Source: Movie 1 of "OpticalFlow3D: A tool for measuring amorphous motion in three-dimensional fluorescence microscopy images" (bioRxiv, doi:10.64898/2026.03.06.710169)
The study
The authors present software that calculates a 3D motion vector at every voxel of a fluorescence time-lapse, without segmenting objects, and try it on samples from single cells to a whole embryo.

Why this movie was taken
It is the first worked example, on non-muscle myosin II in one living U-2OS cell on fibronectin-coated glass, with no drug or other perturbation. Left: spinning disk confocal images of myosin II (mStayGold-RLC, grey). Right: the calculated flow field, arrows coloured by flow magnitude from 0 (dark blue) to 0.25 µm/min (yellow); magnitude reflects intensity change as well as displacement. Low-reliability voxels are masked out (black). Top: one xy slice; bottom: one xz slice. Arrows are thinned and lengthened in the matching figure, probably here too. One volume every 45 s (41 planes, 0.2 µm apart); clock MM:SS, 02:15 to 12:45. Scale bar 25 µm.

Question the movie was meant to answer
How does myosin II move in different parts of the cell, in the xy plane and in z, and how does flow magnitude vary across the cell and over time?

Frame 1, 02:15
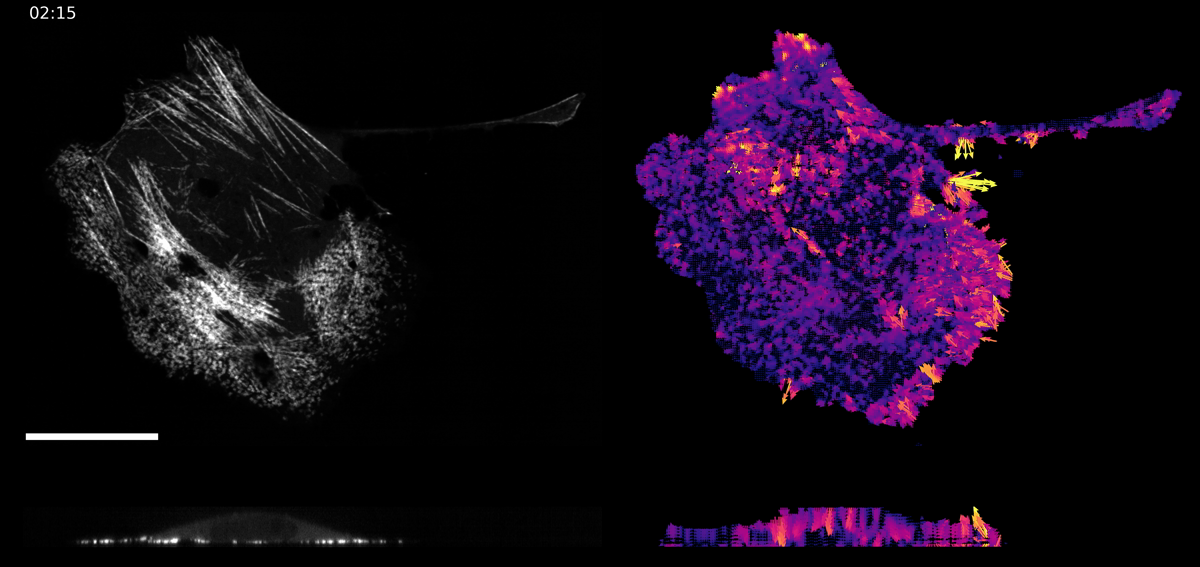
Non-muscle myosin II is the motor that lets this U-2OS cell pull on its actin and, through adhesions, on the fibronectin beneath. Its molecules assemble into short bipolar filaments that slide antiparallel actin filaments; phosphorylation of the regulatory light chain, tagged here, promotes assembly and activity. In other spreading cells, myosin filaments form in the lamella behind the edge, ride inward with retrograde actin flow, and merge into arcs and stress fibres. With no drug added, the movie asks how that steady-state machinery moves from region to region.

The cell is well spread and has divided its myosin into distinct networks. Long, parallel stress fibres span one side, thick bundles cross the opposite side, and broad lamellae hold separate puncta, probably single filaments or small stacks. A thin process, perhaps a retraction tail, trails from one corner. In xz, bright myosin hugs the ventral cortex, beneath a dome of diffuse, probably unassembled, myosin around the presumed nucleus.

Flow is already uneven: the lamella below the process moves fastest, largely inward, as expected for retrograde flow, while the thick bundles and neighbouring lamella are slower, perhaps better anchored. The strongest vectors, outward at the notch beside the process, may partly reflect intensity change.

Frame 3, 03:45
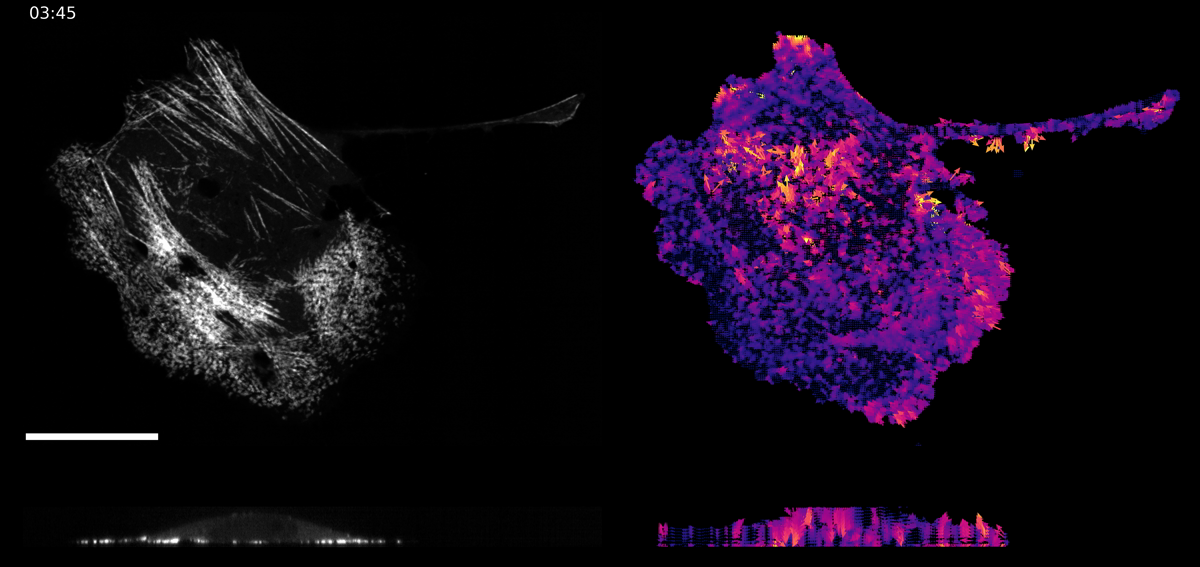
The cell keeps its overall myosin architecture while the motion within it is redistributed. The thick bundles and the shafts of the stress fibres hold position, but myosin at the margins visibly moves: puncta at the rim of the lamella below the process have travelled about 0.2-0.3 µm inward in 90 s, which directly supports retrograde flow. The myosin ends at the outer corners of the parallel stress fibres have drawn in by nearly 0.4 µm, about 0.25 µm/min. The lamella's flow is already somewhat slower than at 02:15.

In the myosin-poor centre beside those fibres, fast flow spreads, and many vectors point toward the fibres. Thin myosin filaments are becoming more numerous and brighter there, especially between the fibres and the upper end of the thick bundles. Local filament assembly, or ventral cortex coming into focus, may therefore produce much of this flow through intensity change; shifting diffuse myosin or nuclear movement could add to it.

The long outward vectors at the notch fade without visible edge advance, favouring a transient intensity change, though a small cluster of strong vectors remains on its inner side.

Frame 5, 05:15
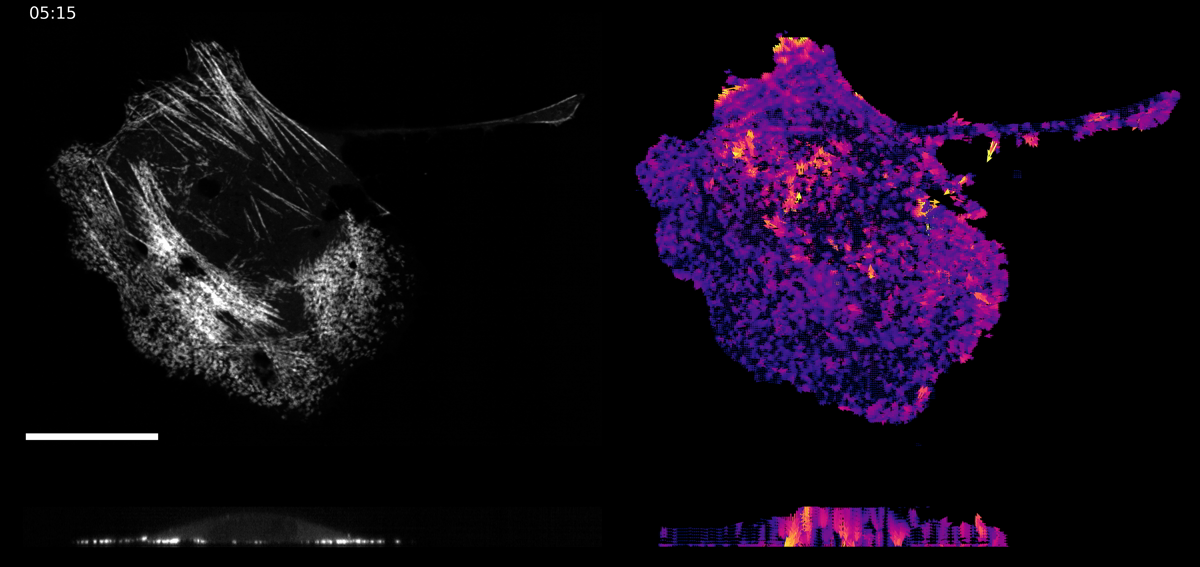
The cell's thick bundles and stress-fibre shafts hold their place while the burst of motion in the myosin-poor centre subsides into scattered patches without one shared direction. A whole-network contraction is therefore unlikely. Myosin filaments keep accumulating between the parallel fibres and the upper end of the thick bundles, so part of this flow probably reports local filament gain; nuclear or cytoplasmic movement may contribute, and weak signal makes vectors here less certain. In xz, strong flow spans the height of the dome, partly perhaps through axial blur. Ventral myosin on the thick-bundle side moves slowly, but the lamella side still flows fast.

Beneath the process, the displayed flow slows a little further, yet rim puncta still move inward at roughly 0.16 µm/min, so retrograde flow continues.

Flow rises modestly around the parallel stress fibres and stays high at their outer corners, where myosin keeps drawing inward at about 0.28 µm/min. In other U2OS cells, actin assembling at adhesions lengthens low-tension bundles at about 0.25 µm/min but tensed ventral fibres at only 0.02 µm/min (PMC4714978), so either assembly at weakly loaded ends or retraction of the corner could explain it.

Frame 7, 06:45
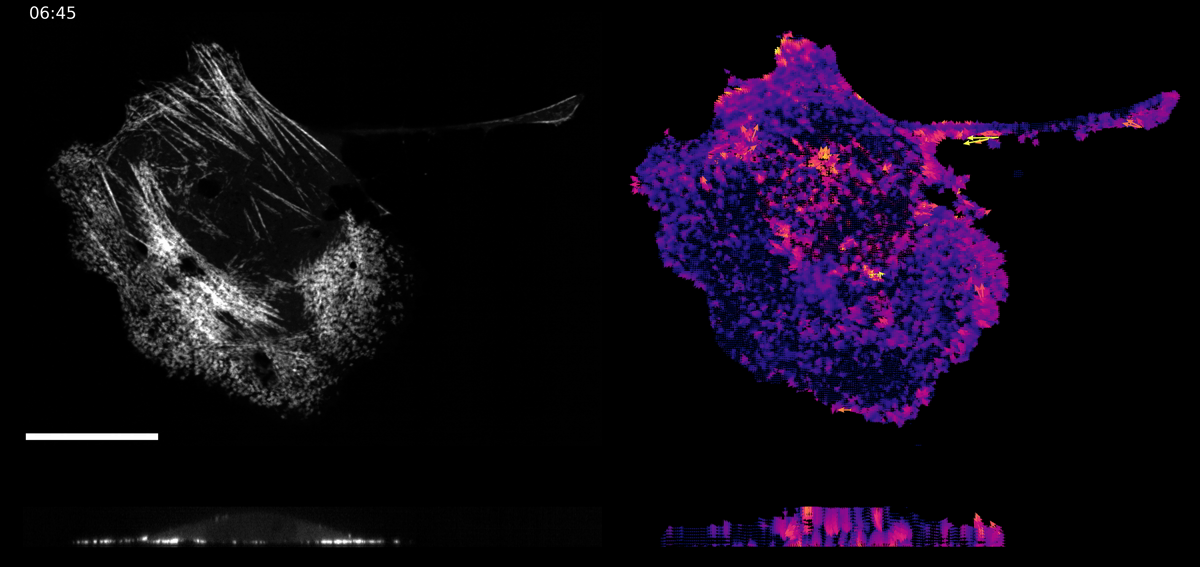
The cell slows its myosin further across the thick bundles and the lamella outside them, while motion persists at the margin and in the myosin-poor centre. The bundles stay in place, so they are probably held by adhesions under balanced tension; slow flow need not mean inactive motors.

Below the process, the lamella is faster at its outer rim than nearer the cell centre, and its rim puncta still creep inward at just over 0.1 µm/min. Myosin may decelerate as it joins denser, better-anchored actin, as in other lamellae. A few strong rim vectors run along the edge, so inward retrograde flow cannot explain them all.

Flow strengthens at the base of the process, where the largest vectors turn toward the cell body. The myosin-rich tip has drawn in by about 0.4 µm since 02:15, so slow retraction under tension is plausible, though intensity change in this dim region could contribute.

Fast patches continue in the centre without a common direction, while filaments go on accumulating beside the parallel stress fibres, so some patches may mark assembly. In xz, small bright myosin spots appear on the dorsal surface above the nucleus, perhaps cortical myosin assembling or a passing vesicle.

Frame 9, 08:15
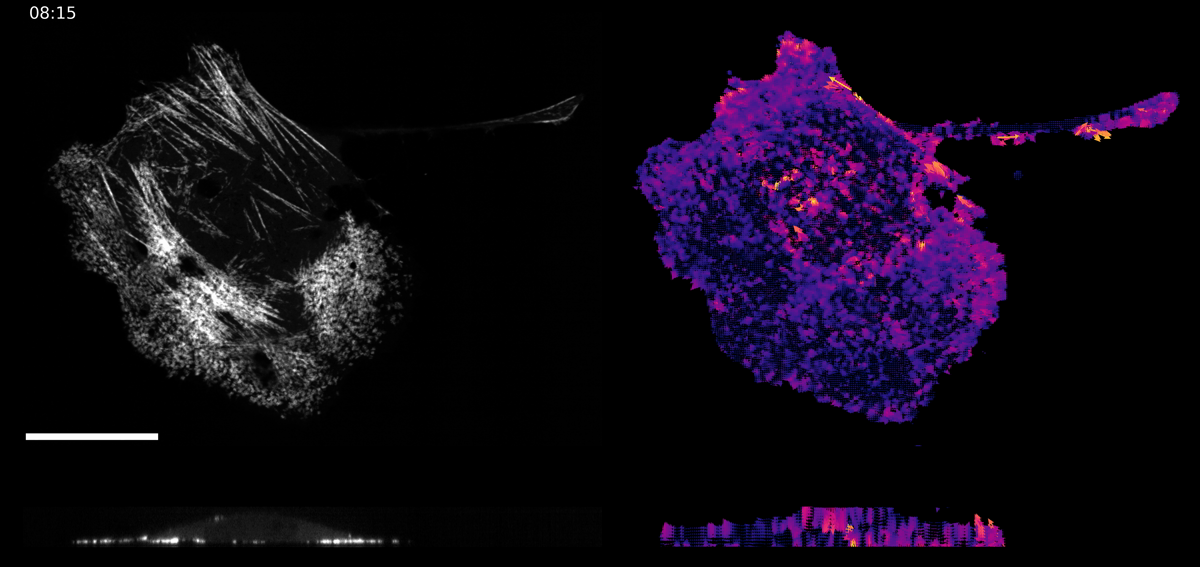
The cell shows no network-wide contraction: its thick bundles and stress-fibre shafts hold position while its margins creep inward. The process tip has drawn in by a further 0.3 µm since 06:45, and myosin at the outer corners of the parallel fibres by about 0.2 µm. In the centre, fast patches become fewer and cluster nearer the thick-bundle side, pointing in mixed directions. The gain of filaments there has largely levelled off, so assembly may be slowing; local fluctuation or noise could explain the remaining patches.

Below the process, rim puncta advance about 0.2 µm inward in 90 s while tracked puncta farther in do not measurably move, and the strong edge-parallel vectors fade. Myosin arriving from a moving rim at a nearly stationary interior should pile up, and this lamella is clearly brighter than at 02:15; local filament assembly could add to that.

The strong bodyward flow at the base of the process was brief. Strong vectors now lie farther out along it, in differing directions, where small side spurs change in brightness. At the notch, vectors largely agree, pointing toward the parallel stress fibres, and a small myosin node on its edge has moved inward by a few tenths of a micrometre, consistent with edge tension.

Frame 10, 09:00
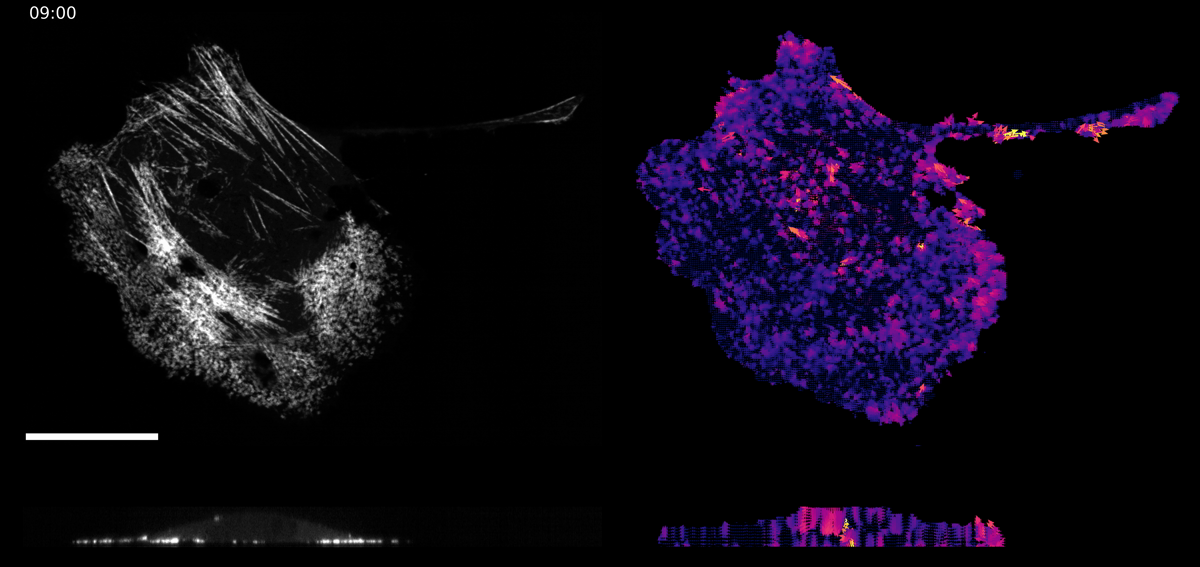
The cell quiets almost everywhere at once: flow drops through the parallel stress fibres and their outer corners, the thick bundles and the lamellae, while the bundles and fibre shafts stay in place. A fall in contractile activity could do this, but so sudden a change in separate networks may partly reflect a small shared shift of the sample at the preceding time points.

Strong vectors remain along the outermost fibre, pointing lengthwise toward the corner. Myosin at that corner is still edging inward, so motion toward it would more likely mean uneven contraction along the fibre, or a local intensity change.

The central fast patches thin out and scatter, again without a shared direction, although a few vectors keep their position and heading. Single-frame noise explains those less well, unless the calculation pools neighbouring time points. In xz, the dome still flows faster than most ventral myosin, but not faster than the lamella's edge.

Below the process, the lamella keeps its fast rim and slower interior, with rim puncta still advancing inward. The notch vectors still point toward the stress fibres, and the node on its edge continues to move that way, so inward pull there is real rather than intensity change alone.

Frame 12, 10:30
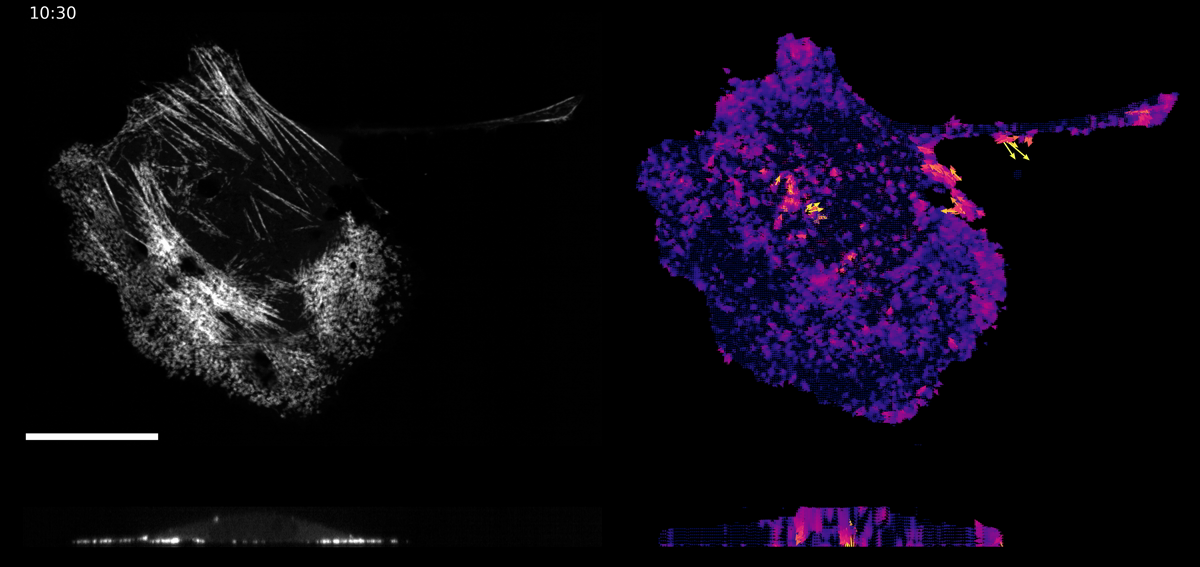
The cell concentrates its fastest motion at the notch beside the process and in a few central spots, while its stress-fibre shafts and thick bundles hold position. At the notch, flow strengthens and still points into the cell, toward the parallel fibres. The bright node on its edge has moved in by about half a micrometre since 05:15, and the small foot beyond it draws in too, so myosin is really being pulled inward along this curved, poorly supported edge, probably by tension.

Below the process, flow falls in both rim and interior, but the rim remains clearly faster. Its puncta now advance at about 0.1 µm/min, roughly half their initial speed, so retrograde flow has slowed rather than stopped. Flow rises modestly at the inner margin of the thick bundles, where myosin begins to dim slightly, possibly local filament loss; the lamella outside the bundles stays slow.

One central spot intensifies in place as its neighbour fades, without agreed direction, so local fluctuation remains likelier than transport. The strong lengthwise vectors on the outermost stress fibre vanish, favouring a brief intensity change. The sideways vectors at the process lie on a small side spur with a bright tip, so they probably report that spur changing rather than sliding along the strand.

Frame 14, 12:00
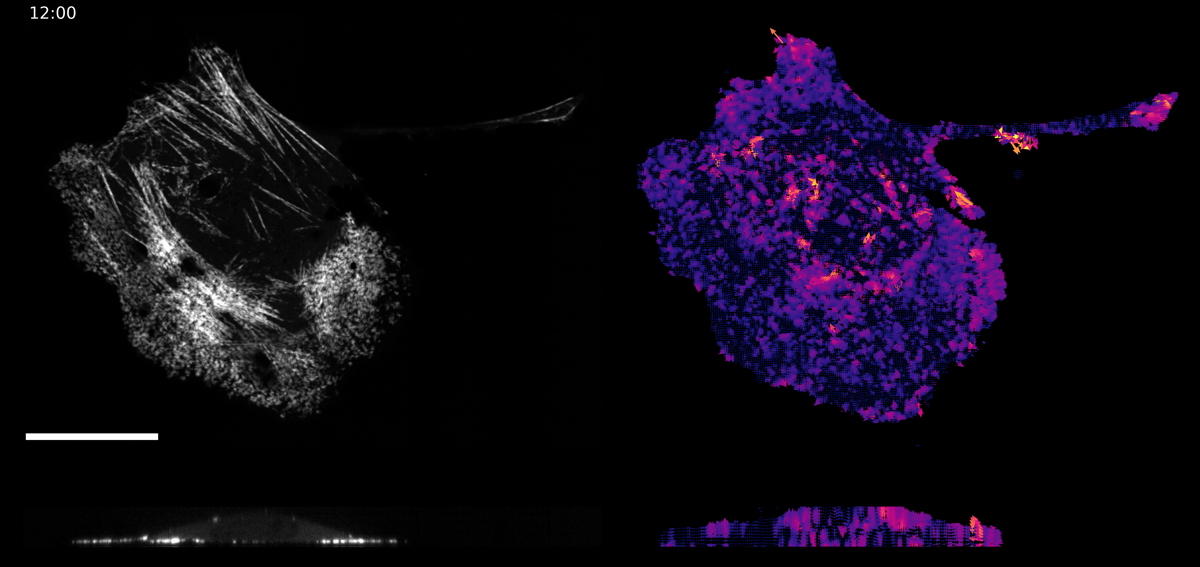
The cell loses myosin along the inner border of the thick bundles, where they give way to the myosin-poor centre, just as flow there grows. The modest rise noted at 10:30 spreads toward the inner side of the lamella below the process, and both borders dim while the outer part of that lamella does not, so bleaching or defocus of the whole plane explains this poorly. The bundles themselves do not shift. Much of this flow therefore probably reports intensity change from filament loss rather than sliding. In other cells, inward-moving myosin and actin reorganise and partly disassemble where the lamella meets the cell body; similar turnover could occur here.

At the notch, fast flow shrinks to the part nearest the lamella, still pointing toward the parallel fibres, and the edge node creeps in another 0.2 µm. The process tip draws in by nearly 0.4 µm in the same 90 s, its quickest retraction so far. Vectors on the strand become more mixed around the side spur, which shifts slightly.

The brightest central spot fades while others persist or appear, again without a common direction. In xz, the dome is slower than in the early movie, and ventral myosin on the lamella side now flows about as fast.

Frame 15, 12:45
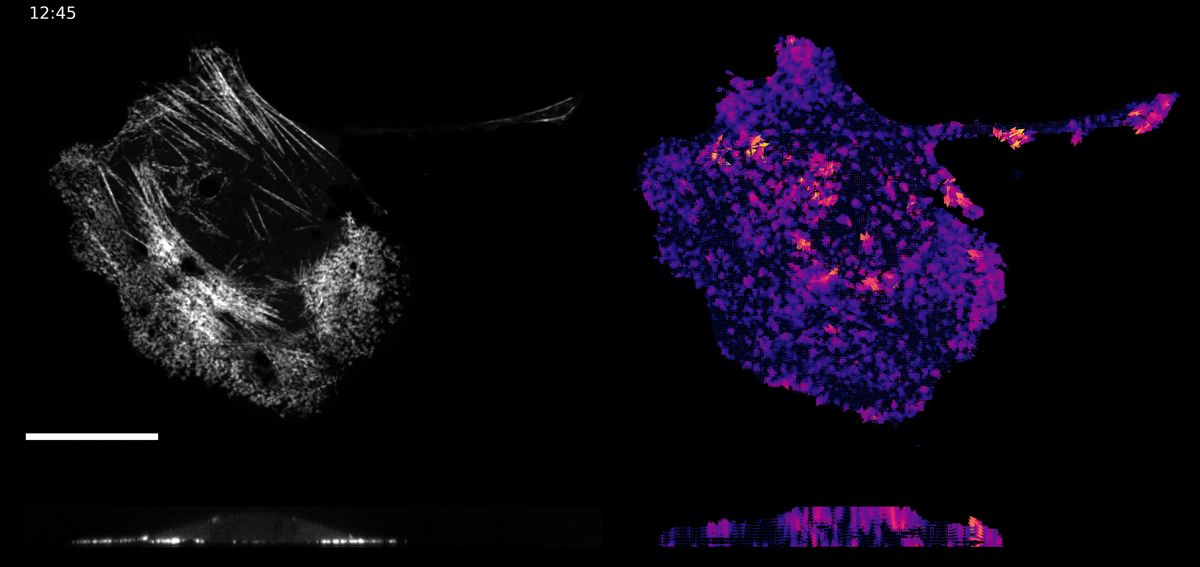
The cell ends the movie with its contractile architecture intact and its fast motion still local. Along the inner border of the thick bundles, the patches seen at 12:00 persist, one narrowing and the other tightening into a compact spot, and myosin there continues to dim, by about a sixth since 09:00. That supports ongoing local loss or turnover, though neighbouring time points may be pooled. Flow rises where one end of the parallel stress fibres approaches the thick bundles. Its vectors diverge, so unequal tension where the two networks meet is only a guess, and intensity change could explain it.

The notch keeps its vectors toward the parallel fibres, and the lamella below the process keeps its faster rim. The upper central patches rearrange while lower ones stay put, fitting local fluctuation.

At 0.25 µm/min, the bundles would have moved about 2.6 µm over the whole movie; they have shifted only about 0.2 µm, no more than sample drift. The margins have not stood still: rim puncta below the process have moved 1.0-1.4 µm inward, the process tip 1.3 µm, and the myosin ends at the stress-fibre corners 1.7-1.9 µm. The cell thus anchors its core while its periphery draws in. Dim regions, including the now slower dome, remain harder to interpret.

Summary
Non-muscle myosin II assembles into filaments that pull on actin, and adhesions pass that force to the fibronectin. From 02:15 to 12:45 this U2OS cell keeps its thick bundles and stress-fibre shafts in place, probably anchored under near-balanced tension, while myosin at several margins draws inward. Rim puncta in the lamella below the process move 1.0-1.4 µm inward, about 0.19 µm/min at first and 0.1 later, as expected for slowing retrograde flow; the rim outpaces the interior, and the lamella gains myosin. Myosin ends at the stress-fibre corners move in 1.7-1.9 µm, the process tip 1.3 µm, and a node at the notch about 1 µm. A broad burst of flow crosses the myosin-poor centre around 03:45 while thin filaments accumulate there, then breaks into patches without a shared direction. From 10:30 flow rises along the inner border of the thick bundles as myosin there dims, suggesting local filament loss.

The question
The movie answers this partly. In xy, regional differences are clear: the lamella below the process moves fastest and inward at 02:15, its rim stays faster than its interior, and the thick bundles stay slow. Changes over time are also clear: flow roughly halves across the cell, with a drop almost everywhere at 09:00; central flow peaks around 03:45; the notch is fast at 02:15 and again at 10:30. In z, the dome flows faster than ventral myosin on the thick-bundle side, but the lamella side is often as fast or faster, and the dome slows by the end. The dome is dim, axial blur stretches its signal, and one slice per plane cannot show net vertical transport. Magnitude also mixes displacement with intensity change, so the fastest values are not necessarily the fastest filaments.

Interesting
1. Flow slows across the cell, and tracked rim puncta slow too. Contractility or actin assembly may be falling, or the cell may be responding to light; small sample shifts could also alter the estimate. I am fairly sure of the decline, not its cause. Vary light dose, track puncta directly and image actin as well.

2. The last 2-3 µm of the outermost stress fibre at its notch end dims by about half, while its shaft does not, and a bright node beyond it appears and moves inward. The edge may be pulling in as this fibre end loses myosin or leaves the focal plane. My confidence is moderate for the motion, low for the cause. Measure intensity through the full stack, label paxillin, and cut the fibre with a laser to test tension.

3. Bright spots appear high on the dome in xz at about 06:00; one brightens from 07:30, stays nearly in place, peaks near 09:45-10:30 and persists to 12:45, with a fainter one on the other flank late on. They could be dorsal cortical myosin assembling, or a vesicle or aggregate. My confidence is low. Check neighbouring slices, co-image actin and a membrane marker, and test whether a ROCK inhibitor removes them.

